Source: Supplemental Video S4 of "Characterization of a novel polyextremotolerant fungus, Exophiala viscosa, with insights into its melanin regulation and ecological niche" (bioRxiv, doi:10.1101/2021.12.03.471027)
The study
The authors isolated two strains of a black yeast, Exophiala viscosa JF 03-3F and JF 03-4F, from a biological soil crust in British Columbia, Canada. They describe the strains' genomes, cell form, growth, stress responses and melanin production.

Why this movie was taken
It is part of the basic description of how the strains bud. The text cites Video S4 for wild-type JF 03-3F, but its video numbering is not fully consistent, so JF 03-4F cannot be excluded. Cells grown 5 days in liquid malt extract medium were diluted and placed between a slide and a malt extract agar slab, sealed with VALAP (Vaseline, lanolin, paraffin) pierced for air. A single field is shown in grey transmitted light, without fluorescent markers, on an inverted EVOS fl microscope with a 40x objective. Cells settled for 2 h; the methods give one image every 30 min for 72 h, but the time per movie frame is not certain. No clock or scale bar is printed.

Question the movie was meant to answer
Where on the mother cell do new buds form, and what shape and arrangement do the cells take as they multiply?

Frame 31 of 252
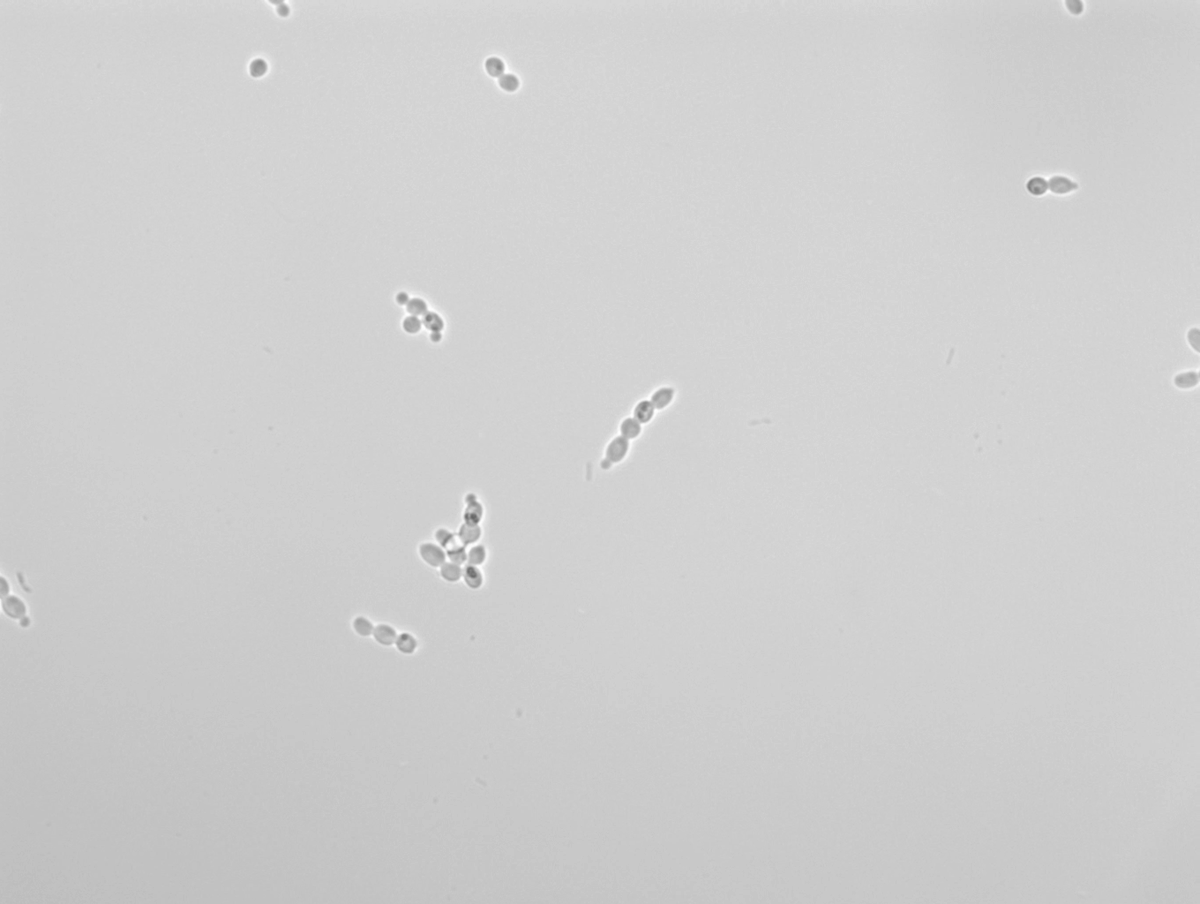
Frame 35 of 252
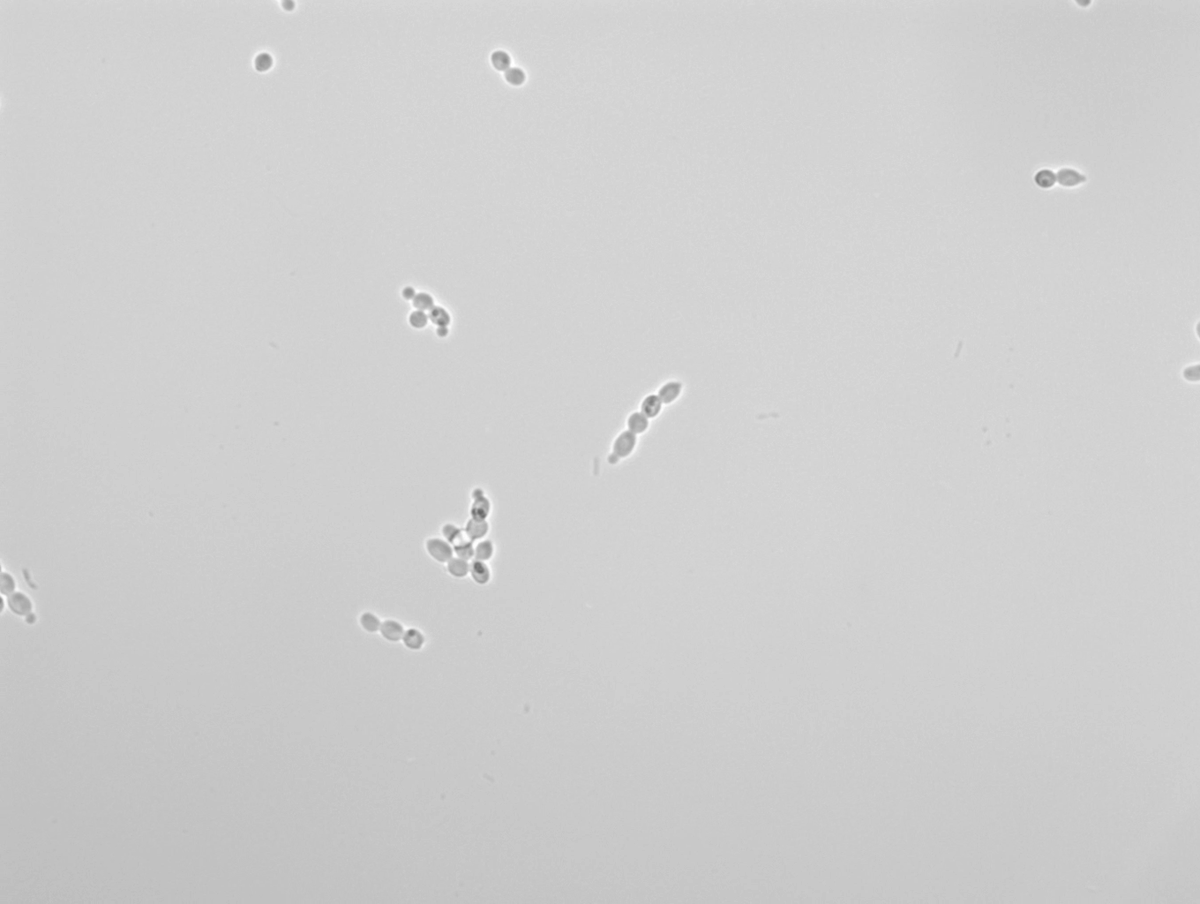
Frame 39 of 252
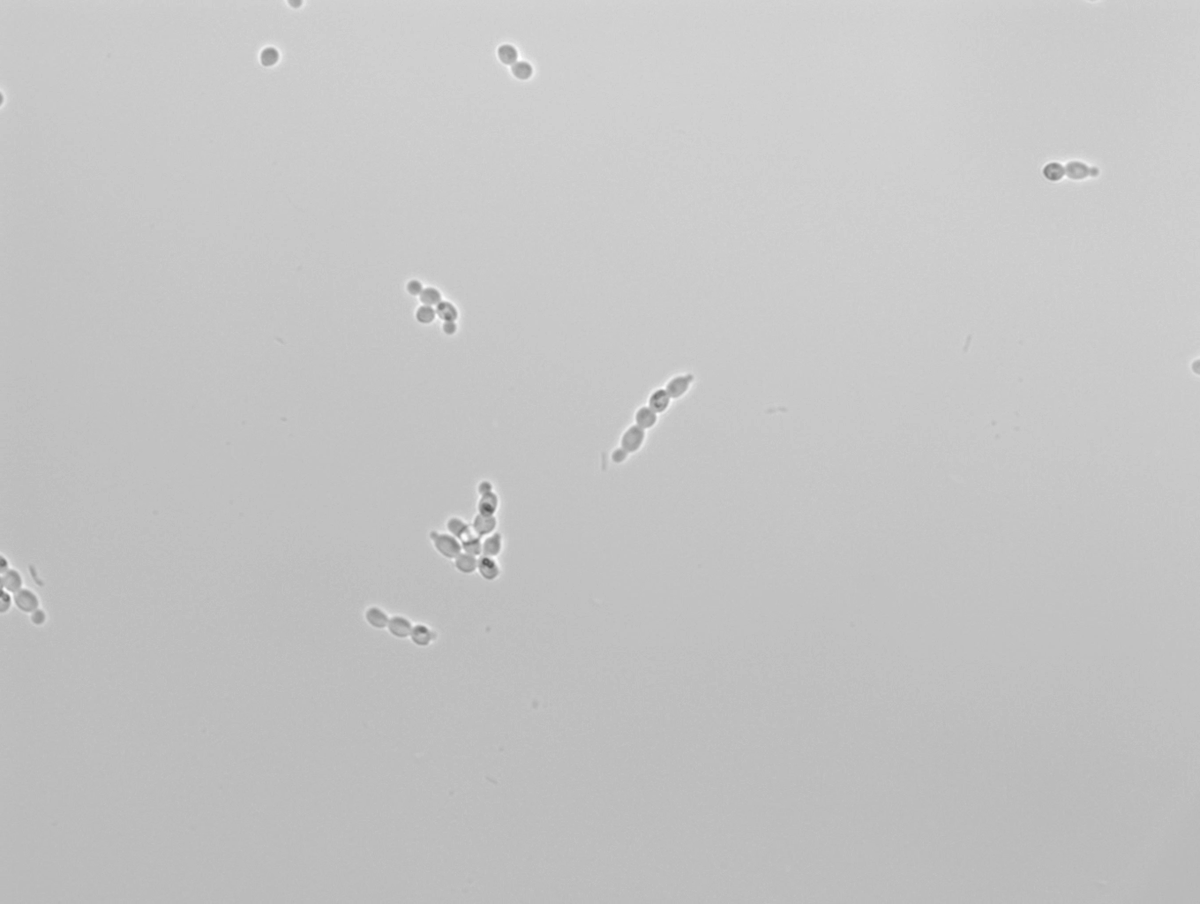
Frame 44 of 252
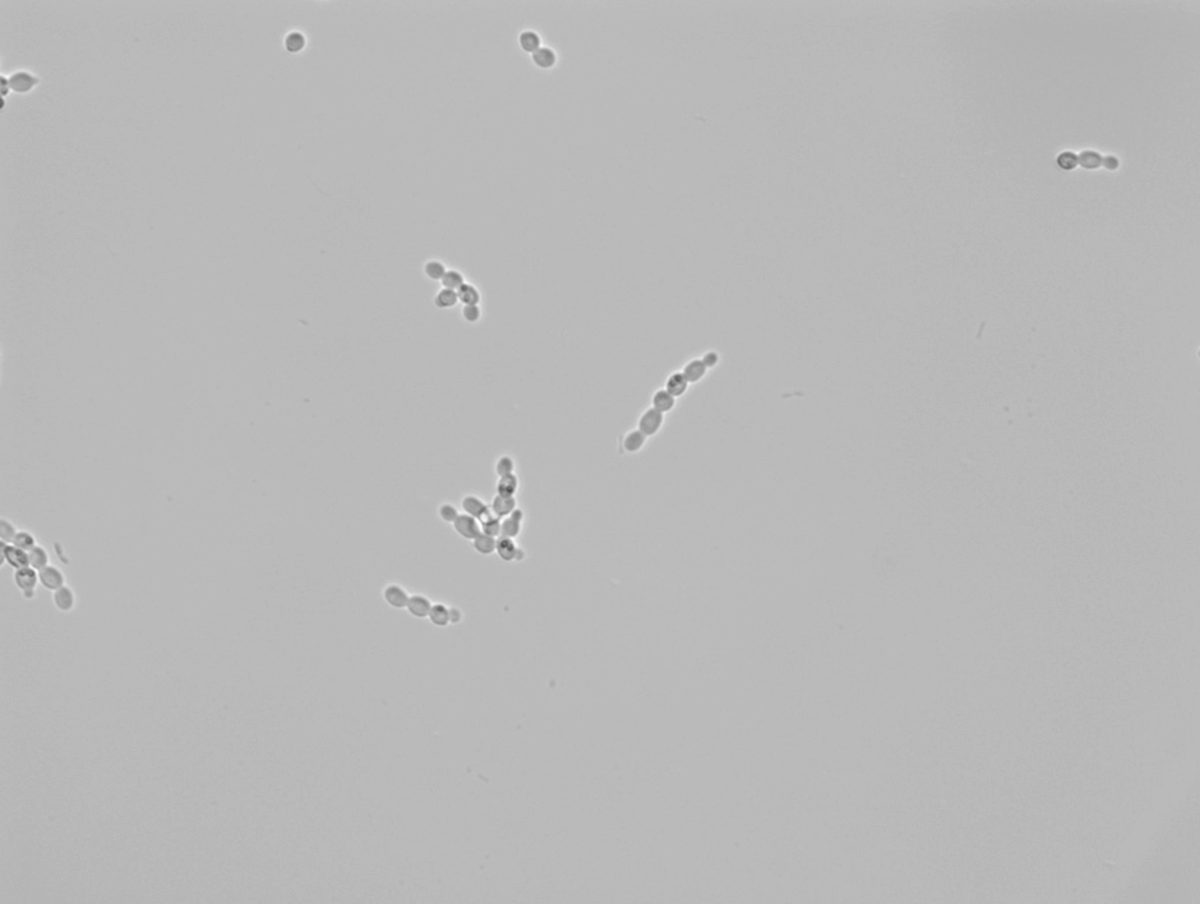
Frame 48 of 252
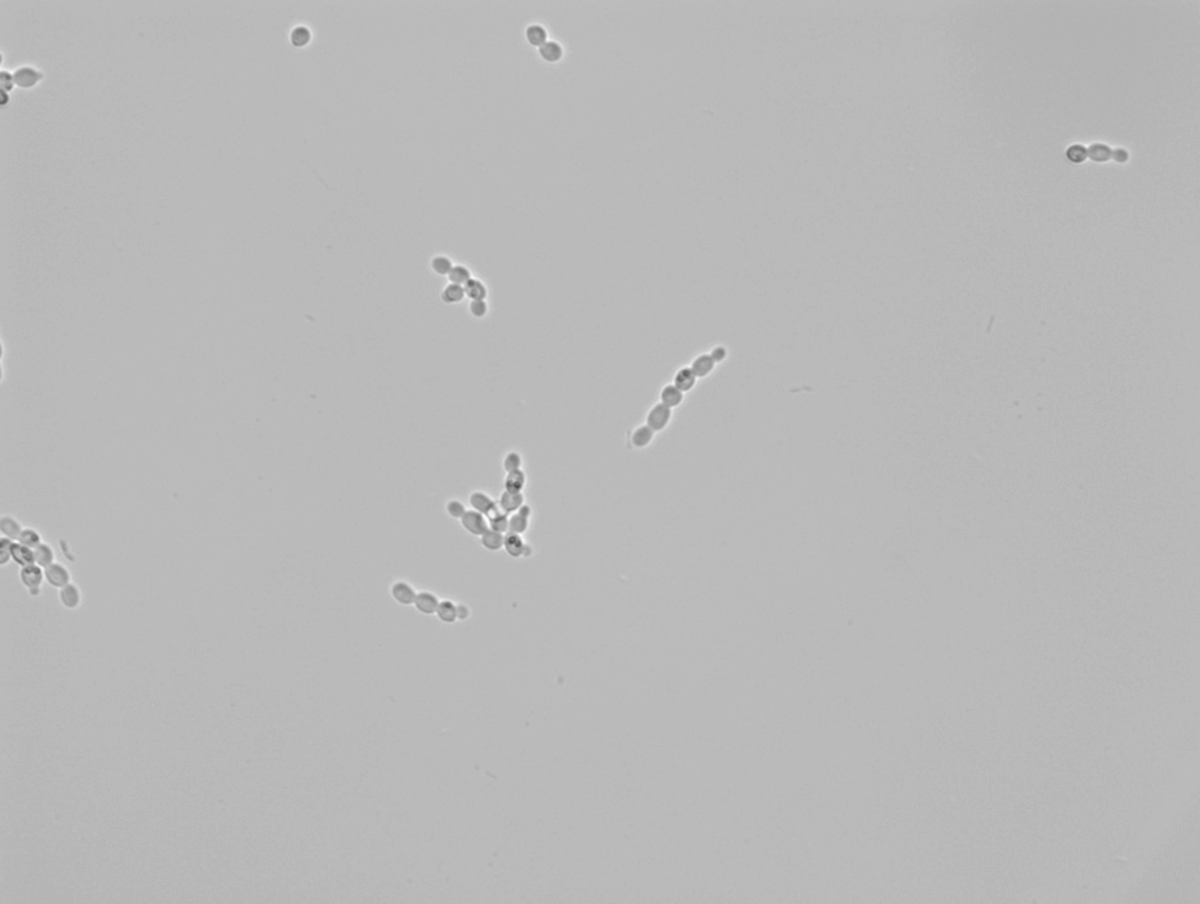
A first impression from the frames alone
Each tip lineage keeps a steady budding interval over several generations, even as its cells become longer. Seen: the lower file of the lower-left cluster shows a new point or knob near frames 29-31, 66, 107, 143, 178 and 207-214, with a possible point at 250. That is roughly 35-41 frames per generation within the sampling. The left end of the lower chain shows tips near 56, 98, 136, 178 and about 221. The cluster's upper-left file shows them near 79, 121, 162 and 200. Over the same period the newer cells become longer than the older inner cells. Each file keeps its own phase, so a field-wide trigger is unlikely. Inference: if the interval holds while the cell made per interval lengthens, bud onset in tip cells may follow a timer, or an added amount of growth, rather than one fixed size. This qualifies the summary's critical-size idea. It also suggests that the shift toward elongated cells changes where growth goes, not how fast the cycle runs.

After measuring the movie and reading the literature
Chain-tip cells bud on a slowly quickening rhythm
In this black yeast the cell at the end of each of eight chains makes its next bud about every nine images, whether it is short or long, and in seven of the eight chains this rhythm quickens during the movie.

First, what could not be tested. There is no nuclear or septin marker, no reliable clock, and one field per strain, so cause and mechanism stay open. Growth speed as the cause of the quickening was tested and is not established once time is removed (p = 0.07; 0.30 in later cycles).

The cell at the tip of each chain buds straight ahead and hands the tip to its daughter. The first reader saw this at even intervals in three files while newer cells lengthen. Reduced to 59 real exposures with drift removed, the movie shows each point within one or two exposures of nearly every frame listed. Five further files bud as regularly. After the first cycles the interval is 8.97 +/- 0.84 exposures (31 cycles).

Two points go against the description. The rhythm quickens in 7 of 8 files, from a pooled 11.0 to about 8.5 exposures; only file A, the reader's main example, is flat. The other strain's movie quickens in 5 of 6 files. And lengthening is neither universal nor steady: C stays near 7 um and A shortens in one generation.

What sets the moment of budding? A fixed projected size is unlikely. Thirty-one tip cells budded at areas from 16.7 to 31.2 um2, having about 93% of that area three exposures earlier. Length does not predict interval with time removed, over a less than twofold range. This supports the reader's doubt about a critical size.

A strict timer fails too. Each cycle has an elongation phase and a plateau. The elongation phase shortens with time at all six thresholds tried; the plateau shows no detectable trend (36 cycles). The reader's claim that elongation changes where growth goes, not how fast the cycle runs, fits the comparison between files, where long- and short-celled files share an interval. It does not fit the change over time.

Phases are spread, so no shared trigger is detected, though eight files give little power. Recovery of old culture cells in fresh medium would explain the quickening; warming would look similar. Both are inference.

The paper describes elongation with each bud and compares budding rates by eye, but I found no intervals or sizes at budding in the passages read. Figs 4N, 5N and 6 are stills. Fig. 6 shows the movie is JF 03-4F, and its hours disagree with Fig. 5N. A size-independent bud timer is known in baker's yeast. What is left as new is the lineage measurement in a black yeast. A decisive test is 5 min imaging with a marker and a change of growth rate in mid-movie.

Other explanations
1. Pure timer. For: interval scatters less than size; long and short files share an interval; file A is flat. Against: interval shortens in 7 of 8 files and the elongation phase shortens. Strict form 0.15; a fixed plateau remains possible.
2. Fixed critical size at bud onset. Against: area at onset spans 1.9-fold, rises with time (rho 0.46), and little growth precedes onset. Fixed projected size 0.08. A volume rule, or a threshold that moves with growth rate, is not excluded.
3. Adder in length. For: length rises less than in proportion to speed (log-log slope 0.5-0.6). Against: added length varies (CV 0.14). 0.1. No formal birth-size adder test was possible, because each cell is made as a bud.
4. Warming or a changing camera interval. For: quickening in both movies. Against: the plateau does not shorten, but its coarse sampling makes this weak. 0.2.
5. Repeated or interpolated frames: excluded by using one frame per exposure.

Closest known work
- PMC6303054 (opened), nearest: in S. cerevisiae, bud duration does not depend on mother size, against a bud sizer and an adder. Same: size-independent timing with variable bud size. Differs: optogenetic giant cells, septin markers, tenfold size range, bud emergence to cytokinesis. Left as new: natural tip lineages of a black yeast followed for 4-6 generations, bud to bud, with an elongation phase that shortens over time.
- PMC10512279 (opened), Hortaea werneckii time-lapse: salt changes pseudohyphal or yeast form; it cites highly heterogeneous size and division time. No tip-lineage intervals in the passages read.
- PMC11620580 (abstract only), model of filamentous S. cerevisiae colonies.
- PMC4767323 (abstract only), Candida albicans filament division.
Searches for black-yeast and Exophiala budding timing gave no equivalent; they cover titles and abstracts in open papers only.

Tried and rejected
- First tip tracker saturated and followed a neighbour in A; redone. Cycle H-0 removed because the tracker jumped; E-0 and J-0 also removed from the phase test for noisy early traces.
- Raw link of mother length with next interval (rho -0.54) vanished after removing time (r = -0.24, p = 0.28).
- Speed as driver of interval: raw link, not established with time removed.
- Interval as a property of each file: not found (p = 0.73). Residual SD 0.67 exposures against 0.41 from sampling alone, so finer structure cannot be tested.
- File I left out (tip leaves focus and meets another file); F used only before collision.
- S3 tip lengths not used, because the tracker sticks on out-of-focus tips; size-independence is thus untested in JF 03-3F.
- Onsets were read once, by one reader, not blind.

